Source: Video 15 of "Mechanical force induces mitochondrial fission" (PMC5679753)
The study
The authors mechanically stimulate mitochondria in cultured cells, using motile intracellular bacteria, an atomic force microscope tip or growth on uneven surfaces, and test which cell components affect how mitochondria respond.

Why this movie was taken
INF2 is an inverted formin, an actin-polymerising protein with an ER-anchored isoform (INF2-CAAX). Live human U2OS cells were treated with scrambled control siRNA or siRNA against INF2-CAAX, and infected 72 h later with GFP-labelled Shigella flexneri, which moves through the cytoplasm by polymerising host actin. Red: mitochondrial matrix (mtBFP, shown in red). Green: both Shigella and actin (GFP-Lifeact). The movie has numbered examples with title cards; which examples are control or INF2-CAAX siRNA is not clear from the caption. In the last frame, a colour merge is on the left and an inverted greyscale view, probably of mitochondria, on the right. Coloured arrowheads were added by the authors at mitochondrial sites of interest. A clock is printed (probably min:s); the frame interval is not stated. Scale bar 2 µm.

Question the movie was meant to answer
How do mitochondria behave when they meet moving Shigella, and does depleting INF2-CAAX change this?

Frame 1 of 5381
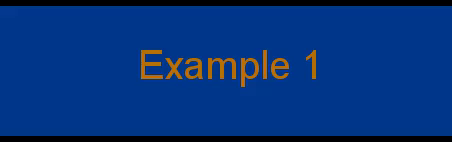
The system is a human U2OS cell whose mitochondria share the cytoplasm with an invading, motile bacterium. Mitochondria form tubules that constantly divide and fuse. In other work, division begins where ER tubules wrap and narrow the mitochondrion; ER-anchored INF2 polymerises actin there, which is thought to help pre-constrict the tubule and promote recruitment of the dynamin-like GTPase Drp1, which completes the constriction. Shigella supplies the mechanical challenge: its surface protein IcsA recruits host N-WASP and Arp2/3, and the resulting actin tail drives the bacterium forward, so it can press on, bend or squeeze organelles in its path.

The experiment asks whether a mitochondrion struck this way merely deforms and recovers, or narrows and divides, and whether that response needs INF2-CAAX. If INF2-built actin is required, depleted cells should divide less often after contact; if force acts downstream of INF2 or bypasses it, division should persist. Because bacteria and Lifeact share one channel, a rod and its tail will have to be told apart by shape and motion, while mtBFP reports matrix continuity rather than the membranes themselves.

No cell is visible yet: this frame is only the title card for Example 1, so the mitochondria's starting state and the siRNA condition remain unknown.

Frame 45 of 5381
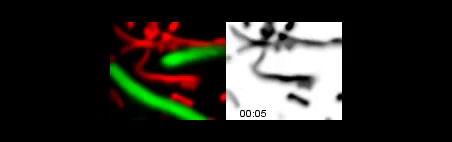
A bacterium is advancing into the pocket formed by a bent mitochondrion. Between 00:00 and 00:05 the upper rod's blunt front moves toward the thin limb that links the mitochondrial cluster to a thicker, distal limb, and the rod tilts slightly. Its dimmer, tapering rear may be an actin tail or a tilt out of focus; the shared channel cannot separate these. Directed movement within seconds fits actin-based propulsion. The long rod on the other side barely moves, so it is probably not pushing now; its length suggests joined or undivided cells.

The mitochondrion has not visibly been struck yet. Its matrix runs continuously through the bend, and the linking limb was already thin and faint at 00:00, so that narrowing cannot be credited to this approach. The straighter mitochondrion alongside the moving rod also stays continuous, though it lies close to the rod's flank. This is the pre-contact baseline; the siRNA condition remains unknown.

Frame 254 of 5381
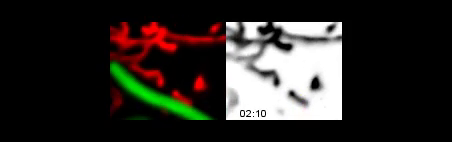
The mitochondrion is struck, stretched and then divides. By 00:35 the bacterium has swung round and pressed its front into the distal limb; by 01:05 it has driven the limb toward the stationary rod, drawing it into a sharp V with the distal tip on its far side. The bacterium then moves off, leaving a faint curved trail that fades by 01:50. This is probably its disassembling actin tail and strengthens the case for actin-driven pushing.

The matrix link to the distal tip almost vanishes at 01:15, while the rod is still alongside, then regains some signal by 01:50 as the tip stretches back toward the apex. Only at 01:55 to 02:00 is it lost again, as the proximal limb recoils and curls and the distal tip retracts and rounds up. A tether under tension was probably holding until then. The apex had been pressed against the short mitochondrion nearby, which was already separate at 00:05 and is not a product.

The delay after impact argues against simple slicing and fits force-induced constriction completed by fission machinery, probably Drp1, although delayed mechanical rupture remains possible. The recoil makes a mere matrix gap unlikely. INF2's role cannot be judged without the siRNA condition.

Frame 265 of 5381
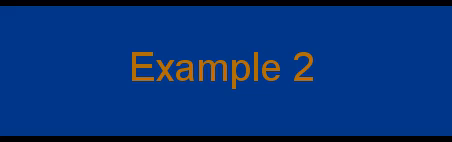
The first encounter ends with the mitochondrion in two pieces. At 02:10, the last view before this title card, the proximal limb still ends in a hook, its former distal tip is a compact, separate body, and no matrix signal bridges the gap. The short mitochondrion beside the long rod is the one that was separate from the start. Only about 15 s had passed since the recoil began, so the record is too short to show whether the pieces stay apart. Mitochondria can refuse through mitofusins and OPA1, or the distal piece might be left for transport or turnover, but neither outcome is visible here.

Example 2 should show another mitochondrion meeting Shigella, but no cell is visible yet, and the card does not name the siRNA. The useful comparison will be whether thinning again persists after the bacterium leaves and is followed by recoil. That sequence would support force-triggered division; one event alone could be a spontaneous fission that happened to follow contact.

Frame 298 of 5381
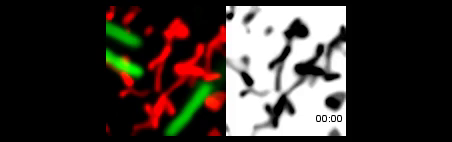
Example 2 opens with a branched mitochondrial network that already has narrow stretches before any push can be seen. Thick, matrix-rich bodies are joined by thin, faint limbs, including one that links two larger clusters in the middle of the network. These limbs probably hold little matrix, either because the tubules are being pulled out or because they are constricted, so their faintness alone is not evidence of division. Later thinning must be judged against this state.

Three Shigella surround the network. Two lie nearly parallel, and the front half of one overlaps a mitochondrion that thickens beside its tip, so contact may predate the recording, although overlap in projection is possible. The third, long rod lies alongside the central linking limb, with one end close to a cluster. No distinct actin tail is resolved, so a single time point cannot show which bacterium is moving. The greyscale panel matches mtBFP and omits the bacteria, confirming that it reports mitochondria. The siRNA remains unnamed.

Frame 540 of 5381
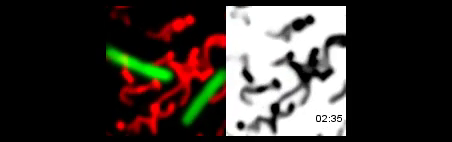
The mitochondrial network is struck at two tubules: one loses its connection, while the thin central link fades but may never fully part. One of the paired Shigella meets the neighbouring tubule by 00:15 and sweeps it into the central cluster by 00:25. It crosses the link at 00:30, turns alongside the long rod by 01:10 and is nearly gone by 01:35. Diffuse Lifeact/GFP signal along its path is probably actin from its tail.

The link drops to faint matrix strands by 00:40, as the rod crosses it. By 01:45 a gap lies at the marked site, and the strands hanging from the upper cluster have gathered into a distinct limb. Yet a pale strand still reaches from the lower cluster toward that limb, meets it by 01:55 and is a clear bridge from 02:05 to 02:35. A matrix-poor tether that refilled fits best, though quick refusion or overlap is possible.

The swept tubule parts from the rounded upper mitochondrion by about 00:55 and is still apart at 02:35, the more convincing division here; force-induced constriction completed by fission machinery or rupture could cause it. INF2's role remains unjudged.

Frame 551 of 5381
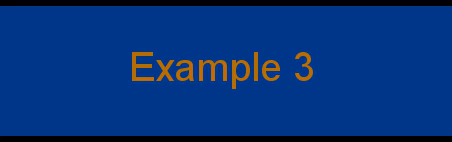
Example 2 ends with the central link's fate unsettled, and no further biology is visible because this is the title card for Example 3. A thin limb bridged the upper and lower clusters for the last 30 s, to 02:35. That favours a real connection over a chance overlap, but only exchange of matrix protein between the clusters would prove it.

So far only Example 1 gives the full sequence of impact, thinning and recoil. In Example 2 the tubule swept along by the bacterium stayed apart from its neighbour, while the central link supports thinning but not lasting separation. In other work, fission and fusion machinery gather at the same ER-marked sites [PMC9725753], so a bridge strengthening within seconds of the gap would not by itself rule out an earlier division.

The card names no siRNA, so INF2-CAAX's contribution still cannot be judged.

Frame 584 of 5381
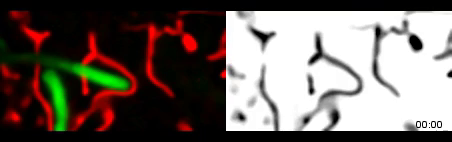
Example 3 opens with a bacterium already pressed into a mitochondrion, probably driven by the clearest actin tail so far. A long, gently curved and fading Lifeact/GFP streak trails from the rear of the bright rod, while its front fits inside a hairpin bend of the mitochondrial tubule. This fit suggests the tubule has been pushed out ahead of the rod, though the bacterium might have entered an existing loop. The matrix remains continuous around the bend, so bending has not yet produced a division there.

Along the bacterium's likely path, two places already show breaks in matrix signal: between the triangular mitochondrion and the limb beneath it, where the tail crosses, and between the branched tubule and the short piece lying under the rod. Passage of the bacterium may have caused either gap, but earlier fission or matrix-poor constriction would look the same in a single time point. The second rod lies alongside the lower limb without an obvious tail. The siRNA remains unnamed.

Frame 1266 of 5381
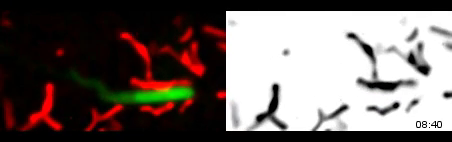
The mitochondrion holds up against the bacterium for minutes, then divides at several places, and the bacterium breaks through. Until 03:10 the Shigella pushes the hairpin forward against a neighbouring tubule. It then stalls, even slipping back slightly by 07:10 with its tail still attached, while the two upper tubules bundle around a loop and the lower limb is drawn along the rod's flank, thin but continuous. The mitochondria probably resist as a taut, elastic barrier.

The lower limb is beaded by 06:30 and parts from the branched stump behind it at 07:30, just as the rod starts forward again. A second break opens beside a matrix bead at the arrowhead by 07:50, and a third by 08:20 where the upper mitochondrion's end curls around the tip. By 08:40 the rod lies between the upper mitochondrion and separate pieces below. Division and release came within seconds of each other, so division may have removed the barrier, or renewed pushing may have caused the last breaks.

Breaks along the flank as well as at the tip fit fission machinery, probably Drp1, acting on a tensed tubule, though rupture or beading remains possible. Near the field's edge another rod sweeps past an oval mitochondrion around 00:25 and again near 04:10, leaving its body whole. The siRNA is still unnamed.

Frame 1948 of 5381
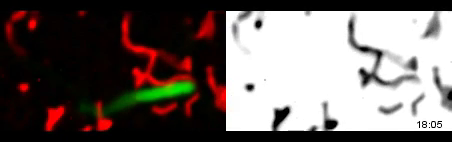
The bacterium stalls again, held among mitochondria it has already helped to fragment. After a last small advance to about 09:20, its front stays within about a fifth of a rod length until 18:05, although the actin tail stays attached while its rear swings toward the branched stump. Actin is probably still turning over and pushing against a load. This weakens my earlier view that division cleared the barrier; other cytoplasmic structures, or weaker propulsion, could also be holding it.

The mitochondria meanwhile reconnect for a time. The upper one is remodelled from a flat segment into a branched limb, and from about 15:05 to 17:25 a matrix loop runs from it around the bacterium's tip to one of the pieces below. By 18:05 that loop is lost. Refusion and a second division at the pressed tip would fit, as would matrix refilling and then leaving a surviving tether. The short piece beside the rod still lies apart after about ten minutes.

Another Shigella enters at about 12:55, presses along the distant mitochondrion from 13:25 to 14:25 and bends its end, leaving diffuse actin but no clear division. Contact alone therefore does not guarantee fission.

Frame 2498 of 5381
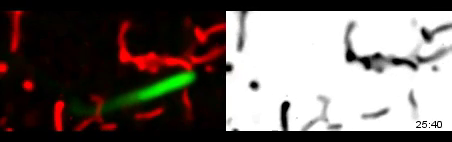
The mitochondria reconnect once more around the stalled bacterium, then separate again where its tip presses. A faint matrix strand runs from the upper mitochondrion around the tip to one of the pieces below from about 18:30; it is clear by 19:30 and persists until about 23:20. It thins by 23:35 and is gone by 24:05, and by 25:40 the upper mitochondrion lies clear of the rod's flank, probably because a tether had been holding it there. Repeated refusion and force-linked fission would fit, but so would one matrix-poor tether that refilled twice and finally parted.

The upper mitochondrion also folds its branches together, shows a small matrix ring at 24:25, then compacts; overlap or self-fusion could make the ring. At about 25:20 a tubule from beyond the bacterium reaches its tip-side end and stays there, perhaps fusing with it now that the lower link is lost. The bacterium pivots slightly toward it without advancing, its tail still attached, so actin probably keeps loading the site. Local remodelling therefore continues under sustained contact, with the siRNA still unnamed.

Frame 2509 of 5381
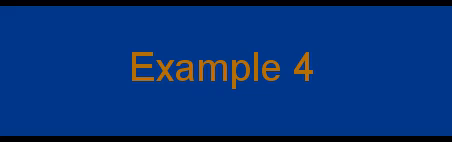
Example 3 ends with the bacterium still stalled and the mitochondria still divided. At 25:50, the last view before this title card, the actin tail remains attached, the tip rests against the end of the upper mitochondrion, and no matrix signal bridges to the pieces below. The break has been complete only since about 24:05, less than two minutes, too briefly to rule out another refusion.

This example adds a caution about cause. Over more than 25 minutes, mitochondria could divide for reasons other than a push: in other work, actin-polymerising Shigella fragments host mitochondria and so escapes septin cages [PMC4931556]. The breaks close to the rod favour a local mechanical trigger, but only counts of division with and without contact could separate the two.

Example 4 has not yet shown a cell, and its card names no siRNA, so INF2-CAAX's role remains unjudged.

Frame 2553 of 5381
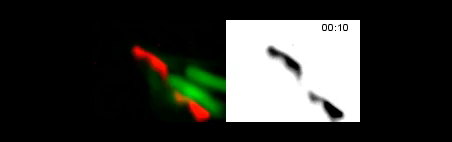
Example 4 probably catches the bacterium pushing through a mitochondrion that is already thinned or divided. Between 00:00 and 00:10 the rod nearer the mitochondria advances slightly, and the adjacent end of the upper mitochondrion shifts ahead of it and bends more sharply, while the lower piece and the second rod barely move. This matched displacement suggests the rod is loading the upper mitochondrion, although the step is small.

Matrix signal fades from the upper mitochondrion's thick middle into a faint taper near the rod's front, and a pale limb from the matrix-rich lower body ends on the other side of the gap. The facing tapers suggest one tubule drawn out across the rod, but the gap was present at 00:00. Earlier fission, or a tether holding too little mtBFP to detect, would look the same.

Weak Lifeact/GFP signal forms a tapering wedge around them, perhaps a narrow cell extension that confines rod and mitochondrion together. No distinct tail is resolved, and the siRNA remains unnamed.

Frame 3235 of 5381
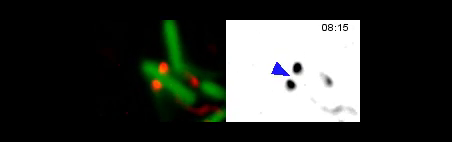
The bacterium drives into the upper mitochondrion and the mitochondrion divides in stages. By 01:40 it has shortened across the rod's front, with its tapered end reduced to a faint knob. By 02:50 the rod has advanced past that knob, leaving it as a separate piece on one flank. By 03:55 the remaining dense body has become two round, matrix-rich beads straddling the tip.

Faint matrix still lies between the beads at 05:35 and 06:55, when they sit close together, but by 08:15 the gap is clear. They were probably a dumbbell joined by a constricted, matrix-poor neck that lasted minutes while pressed by the rod. This fits force-induced constriction followed by fission, probably by Drp1, though pearling of a stretched tubule or rupture could look similar, and membrane continuity is unresolved.

After 03:55 the rod stops advancing and drifts back slightly, perhaps restrained by the cell edge, as the beads come to lie behind its tip. The lower mitochondrion keeps a thin, dim limb. The siRNA remains unnamed.

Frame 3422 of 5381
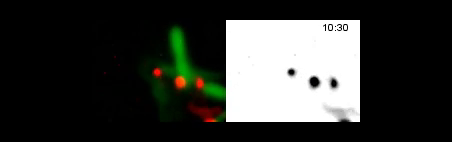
The bacterium breaks free, and the two mitochondrial beads come together before parting again. By 08:45 the rod has shot forward between them by roughly its own length, and by 09:15 it is leaving the view. It trails a curved Lifeact/GFP track that fades over the next minute, probably actin disassembling in its tail. The earlier stall therefore ended abruptly, probably when an obstacle gave way.

With the rod gone, faint matrix links the beads at 09:15, and they form one elongated body at 09:35. This weakens my reading of the clear gap at 08:15 as completed division: a matrix-poor tether may have survived and recoiled, though collapse into the vacated space, overlap or brief fusion could look the same. By 10:05 they separate, and by 10:30 the smaller bead has moved farther away. The beads are now unequal, so matrix may have passed between them, although focus could contribute. Final division after the bacterium departs resembles Example 1; the siRNA remains unnamed.

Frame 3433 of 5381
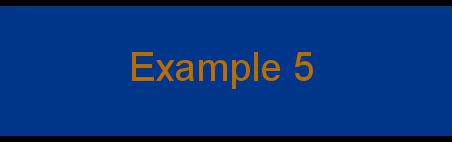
Example 4 ends with the upper mitochondrion probably divided into three compact, matrix-rich pieces, and the system cannot be followed further because this is the title card for Example 5. At 10:30, the last view, no mtBFP signal bridges the rounded pieces. Their final separation had lasted only about 25 s, so a matrix-poor tether or later refusion cannot be excluded. Their rounding fits small fragments relaxing once tension is lost, but swelling or infection stress could also round mitochondria.

Across the examples, clear separation came after the bacterium moved off in Example 1 and for the last parting of the beads here, but under contact in Example 3 and for this example's knob; the gap between the beads also first cleared by 08:15, before the rod left. Departure is therefore not required. What recurs is a narrowed or matrix-poor stage before separation, which fits constriction better than immediate cutting. These are chosen examples, so they cannot show how often contact causes division. With the siRNA still unnamed, INF2-CAAX's role remains unjudged.

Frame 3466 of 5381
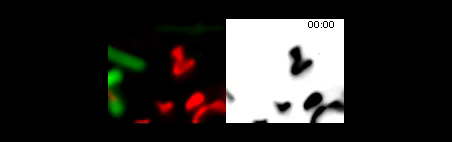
Example 5 opens before the bacteria have reached its most isolated mitochondrion, giving another pre-contact baseline. This short mitochondrion is folded into a hook, with matrix continuous through a modest waist between its upper lobe and the bend. The waist could be a fold seen edge-on or an early constriction, but no bacterium has made it during the recording, so later narrowing there must be judged against this state. The nearest Shigella points roughly toward the mitochondrion across a clear gap, and with no resolved tail its direction of travel is unknown.

Two other rods or rod segments lie close together, perhaps dividing or joined end to end, and a dim strip of mtBFP overlaps them, so contact may already exist there. Below, a compact fragment and an oval body lie near a curved tubule, so some mitochondria are already short, whether from earlier fission or infection. A faint Lifeact strand beyond the hooked mitochondrion is probably a host actin bundle or the cell edge. The siRNA remains unnamed.

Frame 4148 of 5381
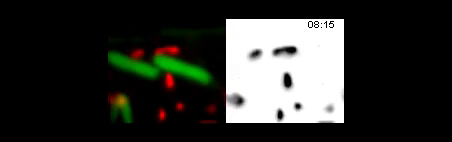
The isolated mitochondrion is caught between two bacteria and divides into three. The rod that strikes it comes from the curved tubule below, not from the nearest Shigella I had singled out. It arrives by about 02:10, and by 03:10 its front fills the hollow of the mitochondrion, which has opened into a C, while the other rod has crept up to the outer side of the bend and probably acts as a backstop.

The matrix is still continuous then, so contact again does not cut at once. As the striking rod swings flatter, the lower piece hangs by a thinning neck from 03:25 and looks separate by 04:20. The other two stay joined by faint matrix until 04:35, and that link is lost by 04:40. Thinning then loss at two sites under the rod fits force-induced constriction and fission, probably by Drp1, though rupture remains possible. Both gaps last to 08:15 with the rods still in place, so this is a lasting separation under sustained contact.

One caution: a small fragment nearby split by 00:30 with no visible bacterial contact, so background fission is also active here. The siRNA remains unnamed.

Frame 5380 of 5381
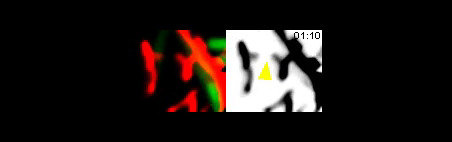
Four more mitochondria are struck in Examples 6 to 9, and each separates at a thinned, matrix-poor link. In Example 6 a long, curved rod bends a compact mitochondrion around its tip by 00:30. One part fades to a pale strip that breaks in two at 01:15, with the rod still alongside. The rod then turns and presses a lower mitochondrion, which folds without clear division; by 02:55 the dense remainder of the first has also become two.

In Example 7 two rods clasp the stem joining a dense lobe to a thick mitochondrion and swing round together. The stem weakens by 02:10 and is gone by 02:20; the lobe rounds up by 04:35. In Example 8 a rod with an actin tail drags a tubule's bend forward and its leading end parts by 00:55, before the rod leaves; a second rod then slides along the rest without clearly breaking it.

In Example 9 a rod crosses a limb between a ring-bearing mitochondrion and a thick trunk at 00:15 to 00:25. The limb is a beaded strand by 00:40 and breaks at 01:00, once the rod has gone, leaving facing stubs and a fading actin tail.

Separation thus follows thinning by seconds to minutes, during or after contact, which fits constriction completed by Drp1; rupture or matrix-free tethers remain possible. The siRNA is still unnamed, so INF2-CAAX's need cannot be judged directly.

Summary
Shigella, probably driven by host actin polymerisation, pushes through cytoplasm filled with mitochondrial tubules that bend, stretch, thin and often separate, in nine examples. In Example 1, a bacterium draws a limb into a V by 01:05; the limb recoils into two pieces only at 01:55 to 02:00. In Example 2, a swept tubule parts by about 00:55, while the central link fades and is a clear bridge again by 02:05. In Example 3, mitochondria stall a bacterium for minutes and separate between 07:30 and 08:20; one piece then seems to reconnect and part twice. In Example 4, a mitochondrion becomes beads, which briefly come together and end as three compact pieces at 10:30. In Example 5, a mitochondrion caught between two bacteria separates into three by 04:40. Examples 6 to 9 show further separations at 01:15, 02:20, 00:55 and 01:00. The delays suggest that force promotes constriction, which fission machinery, probably Drp1, completes. In another recording from this study, labelled DRP1 gathers at a site a bacterium has crossed shortly before it divides. Here neither Drp1 nor the membranes are labelled, so rupture or matrix-poor tethers remain possible.

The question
The movie answers this partly. Mitochondria deform first, and separation follows thinning, during contact (Examples 3 to 8) or after the bacterium has left (Examples 1 and 9, and the last parting in Example 4). Example 2's central link (frames 298–540) is equivocal. Contact does not always divide: passing bacteria in Examples 3, 6 and 8 left mitochondria apparently intact. One small fragment in Example 5 split without visible contact.

The movie does not directly answer whether depleting INF2-CAAX changes this. No example names its siRNA, and chosen events give no rates. Yet a separation occurs in all nine examples, and the movie was made with control and INF2-CAAX siRNA in mind. If any of these cells were effectively depleted, INF2-CAAX is not strictly required; a quantitative contribution would remain possible.

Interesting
1. Thin, matrix-poor links can persist before separation (Examples 1, 4, 7 and 9), and recoil in Example 1 suggests they bear tension. In other work, pulling force can draw out matrix-free outer-membrane tubules that later divide [PMC10998583], so membranes may stay joined after matrix signal fades. I am moderately confident of the delay, less of its mechanism. Outer- and inner-membrane markers, with Drp1 imaging or depletion, could test this.

2. A bacterium with its tail attached stalls among mitochondria from about 09:20 to 25:50 in Example 3, after they have divided. Mitochondria or unseen cytoskeleton may resist its movement. The stall is clear; its cause is not. Labelling intermediate filaments and microtubules, and comparing bacterial speed in cells with elongated or fragmented mitochondria, would help.

3. Faded or separated links regain matrix beside bacteria (Example 2 from 01:55; Example 3 at 15:05 to 17:25 and about 18:30 to 23:20; Example 4 at 09:15). Force sites may support repeated fission and fusion, or one tether may empty and refill. Confidence in the returning signal is good, in fusion low. Photoactivated matrix transfer and mitofusin depletion could test it.

